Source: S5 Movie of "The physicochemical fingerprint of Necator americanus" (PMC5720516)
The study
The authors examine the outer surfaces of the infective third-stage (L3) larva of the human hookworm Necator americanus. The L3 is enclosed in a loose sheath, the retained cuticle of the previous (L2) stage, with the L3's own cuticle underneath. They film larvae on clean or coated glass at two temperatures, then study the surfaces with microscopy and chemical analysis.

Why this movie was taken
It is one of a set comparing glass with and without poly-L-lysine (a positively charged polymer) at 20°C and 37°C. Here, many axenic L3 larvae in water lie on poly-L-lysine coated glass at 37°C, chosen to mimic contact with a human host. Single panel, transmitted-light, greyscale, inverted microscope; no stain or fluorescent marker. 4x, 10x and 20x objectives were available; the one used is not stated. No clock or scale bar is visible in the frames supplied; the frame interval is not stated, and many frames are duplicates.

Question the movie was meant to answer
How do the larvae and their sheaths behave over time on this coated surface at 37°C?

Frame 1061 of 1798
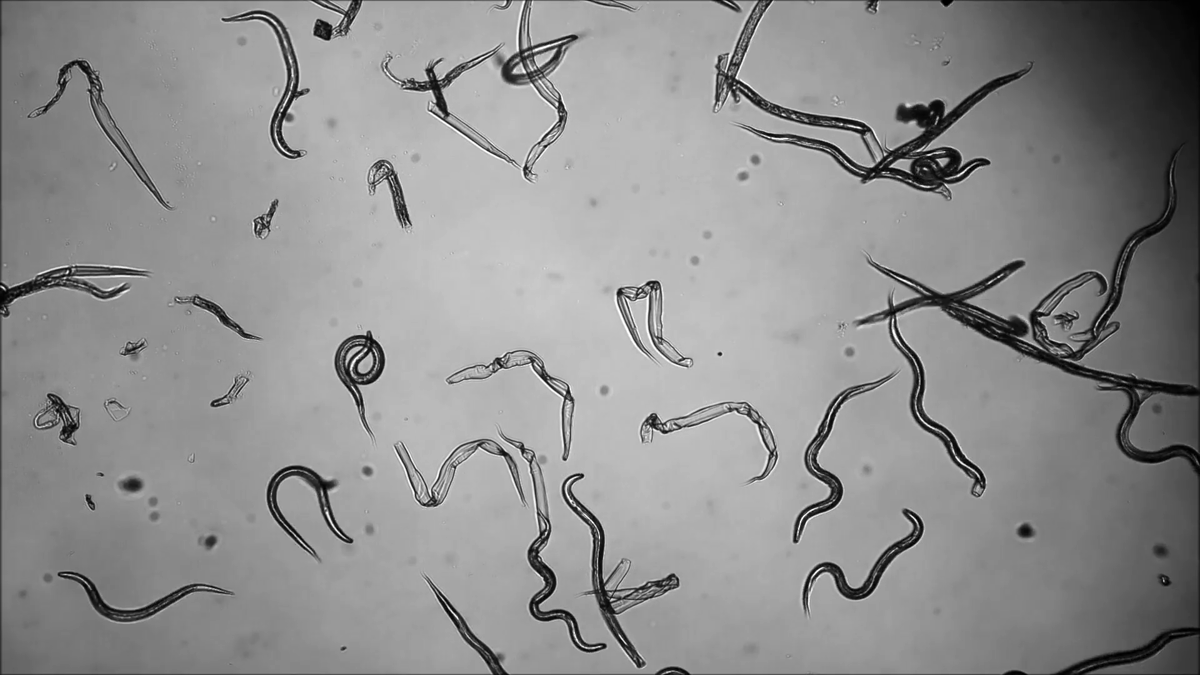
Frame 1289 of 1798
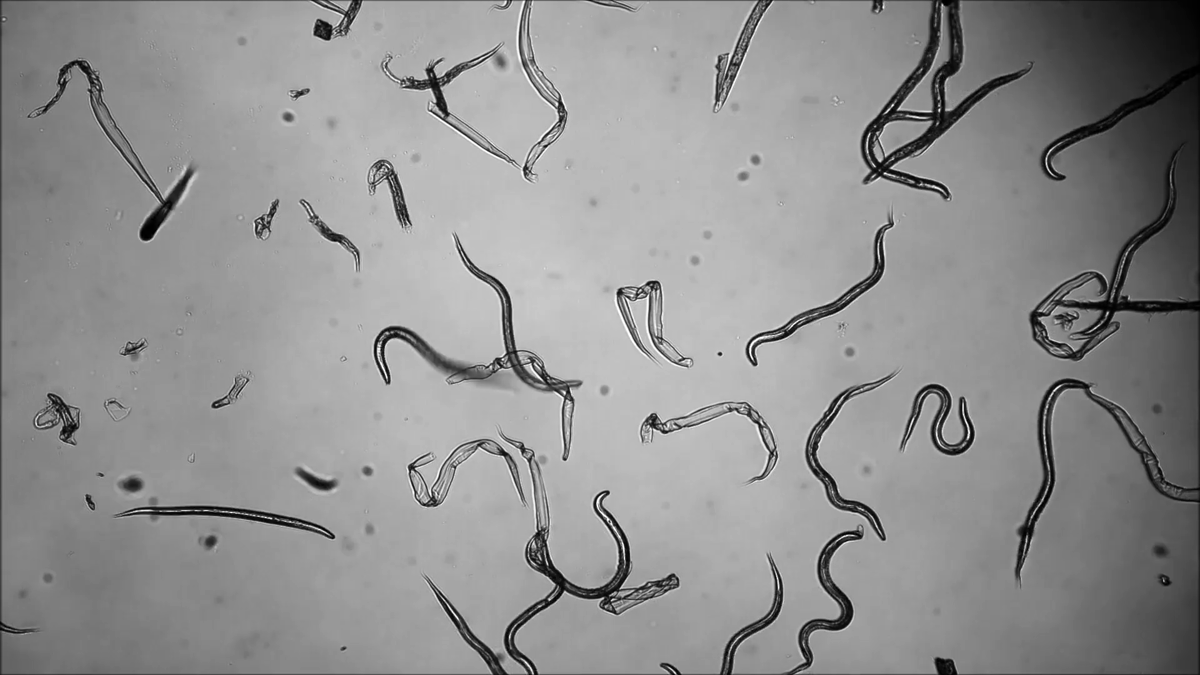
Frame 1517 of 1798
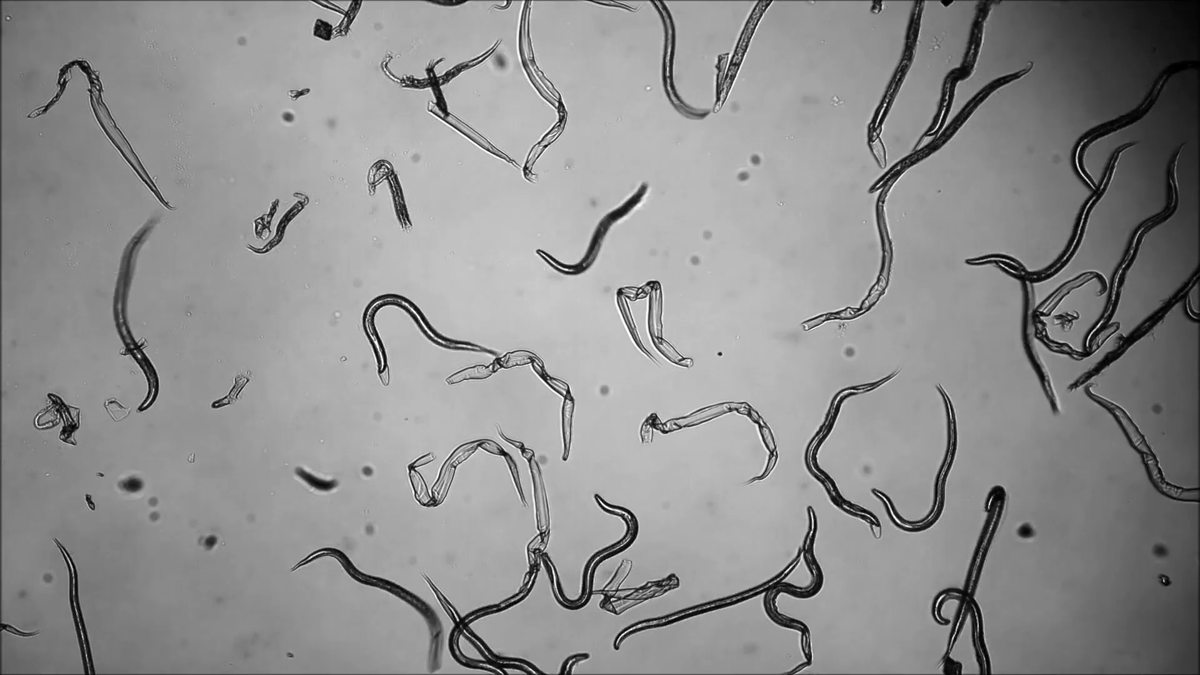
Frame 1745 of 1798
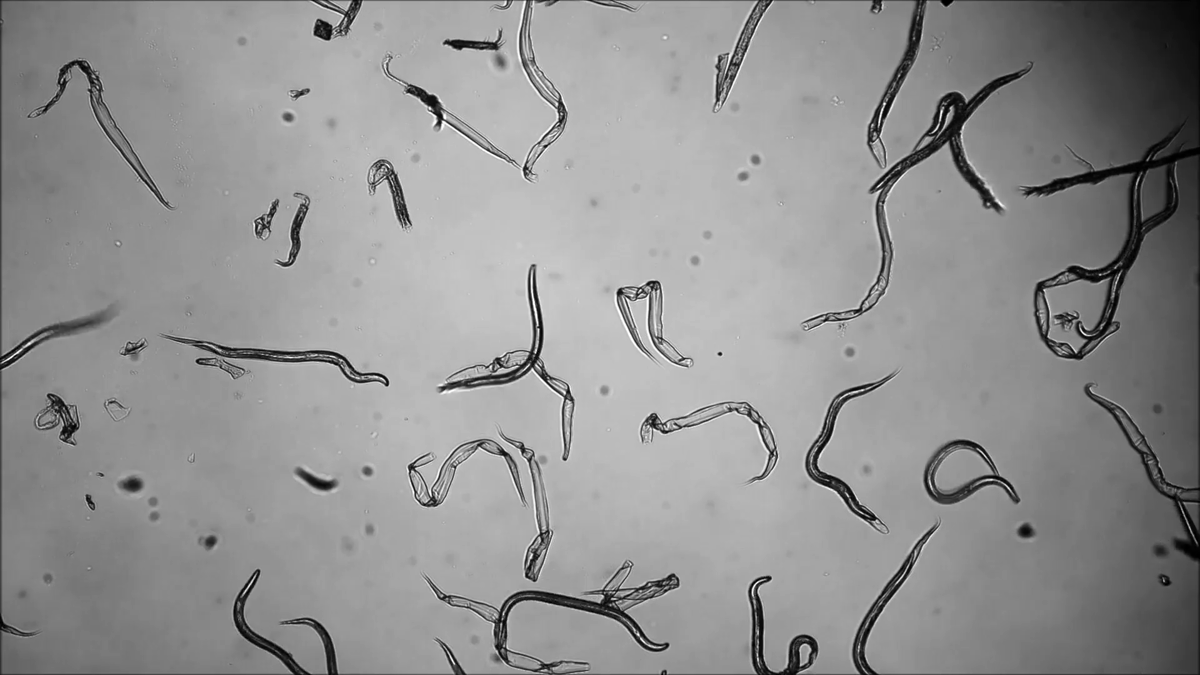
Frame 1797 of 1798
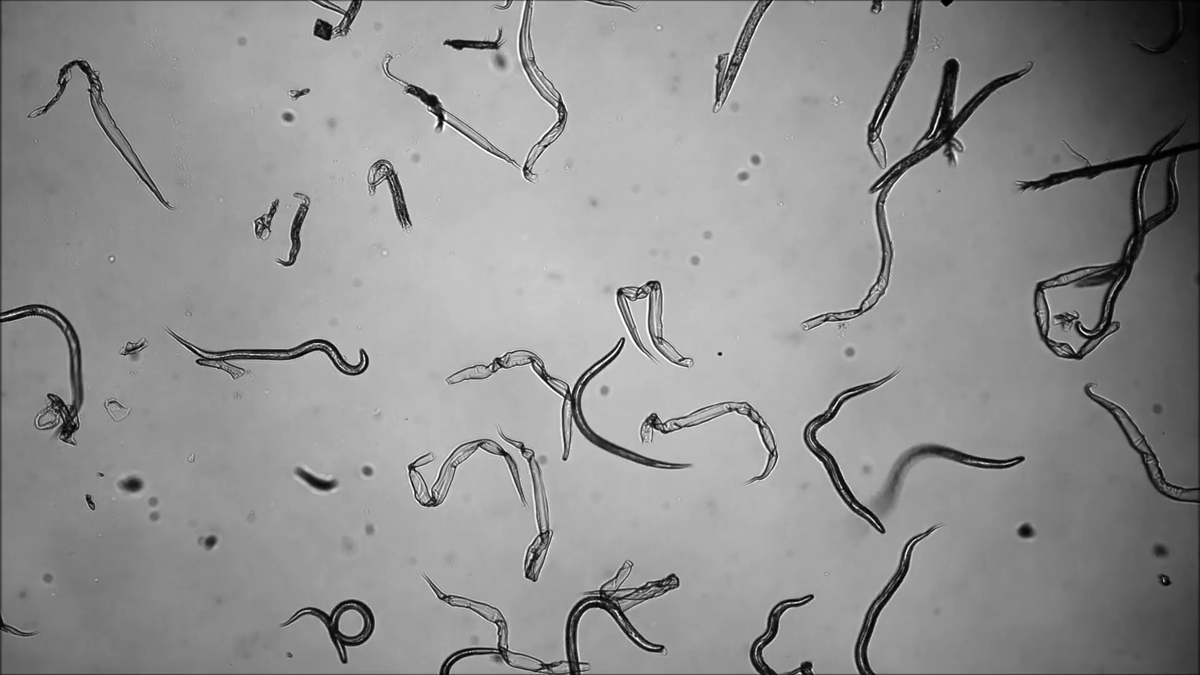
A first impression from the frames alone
Exposed larvae may use a longer-wave, C-shaped swimming gait while sheathed larvae keep several short bends. Seen: larvae with no obvious sheath often take smooth, single-arc C, U or J postures with blurred ends (1437, 1489, 1694, 1797). Larvae with clear sheath ends often show two or more bends, as in the free W-shaped larva at lower right in 924 and 1027 and the tethered larva right of the central tube. Known: in C. elegans, higher mechanical load shortens the body wave and lower load gives C-shaped swimming. Inference: the sheath may load the body enough to change gait, so shedding could change the mode of movement as well as free the animal. Contact with glass and tethering are confounded with sheath state, so the free sheathed larva is the key case.

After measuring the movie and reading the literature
Sheath does not explain hookworms' short bends
Hookworm larvae with a visible sheath on sticky coated glass had slightly more bends on average than larvae without one, but the difference was within chance for the few animals counted, and all four measured larvae in a 20°C plain-glass movie described as sheathed still swam in long bends, so contact with the sticky glass is the likelier, though untested, cause.

The decisive test could not be run: freely moving sheathed and exposed larvae on the same surface at the same temperature, or one larva before and after release. Only 1 of 8 sheathed tracks on coated glass was not held by a nearly still tip. 

The first reader saw C- and U-shaped larvae without a visible sheath and sheathed larvae with several short bends, and suggested that shedding changes the swimming gait. I traced midlines and counted bends, with a synthetic check. The direction is there but is not resolved. Eight sheathed tracks from six animals and six exposed tracks on coated glass do not differ significantly in bends (means by animal 2.49 and 2.11, p=0.39) or in half-wave length (p=0.31). Exposed larvae also make three bends, and a larva with a clear sheath cap makes one open U at frame 997. The proposed key case, the W-shaped larva of frames 924-1057, is sheathed and keeps several bends, but its contact with the glass cannot be judged. 

The other movies count against a sheath-driven gait. On uncoated glass at 20C, 4 of 4 tracks average 1.11-1.76 bends. At 37C five tracks average 2.01, no different from exposed larvae on coated glass (p=1.0). The paper describes these uncoated larvae as ensheathed; I could see sheath ends on some S2 larvae, but S1 is partly inferred, and S1 contains one empty sheath. 

Contact is the likelier reason for short bends, at about 65%. Over 27 tracks, stiller tips go with more bends (rho -0.49), and one exposed larva with a held tail makes 2.88. This is a correlation across movies. Within the main movie it is not significant (p=0.12); a still-tipped S2 larva has only 1.41 bends; and one freely moving exposed larva has 2.89. Temperature and activity are not separated from contact, and adhesion itself was not measured. 

The source paper already reports free sinusoidal movement of ensheathed larvae without the polymer, anchoring and restricted motility with it, and 'jolting' movement after exsheathment. Fig 1, Fig S1 and Fig S3 were viewed; none measures posture. Wave shortening under resistance is known in C. elegans (PMC4277086). What remains is a small set of bend counts from these movies, which does not support the proposed gait change.

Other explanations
(a) Sheath load alone changes gait: FOR, 2.49 vs 2.11 bends by animal. AGAINST, p=0.39; 4 of 4 S2 and 5 of 5 S1 tracks show the longer posture although described as ensheathed. About 7%. 
(b) Behavioural state or temperature: the paper describes thrashing before exsheathment, and S2 at 20C has fewer bends than S1 at 37C (1.43 vs 2.01). AGAINST, S1 and exposed coated-glass larvae match at 37C. Not separable from contact here; about 18%. 
(c) Small sample and selective tracing (repeat sampling of held larvae, loss of crossing or out-of-plane larvae): the non-significant tests allow no true difference at all. About 10%.

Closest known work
PMC5720516 (opened, nearest): same movies; reports sheath anchoring, restricted motility, and irregular movement after exsheathment; what is left is only our bend counts, which do not support a sheath-driven gait. 
PMC4277086 (opened): C. elegans uses long waves in thin fluid and shorter waves at higher resistance; same principle, external load rather than a sheath. 
PMC4133384 (opened, keyword passages): crawling and heat response of skin-penetrating larvae; no sheathed-versus-exsheathed waveform in those passages. 
PMC10676818 (opened, keyword passages): review of skin entry and sheath loss; no gait comparison in those passages. 
PMC2430527 (search listing only): C. elegans swimming and crawling among posts. Five searches listed no paper on sheath and wavelength.

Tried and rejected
A first full-resolution segmentation returned nothing, probably a timeout; rerun at half resolution on alternate kept frames. Still empty sheaths traced as larvae were removed. Four main tracks with uncertain sheath (0, 1, 2, 4; 2.42-3.46 bends) were left out of the sheath comparison but kept in the tip-movement test. A before/after kymograph of one larva was not made because collisions and coils break tracks. Beat rate was not measured: Fig S3 gives stills of this movie labels up to 54 s, but S1 and S2 have no clock that I found. S3 and S4 were viewed, not measured.

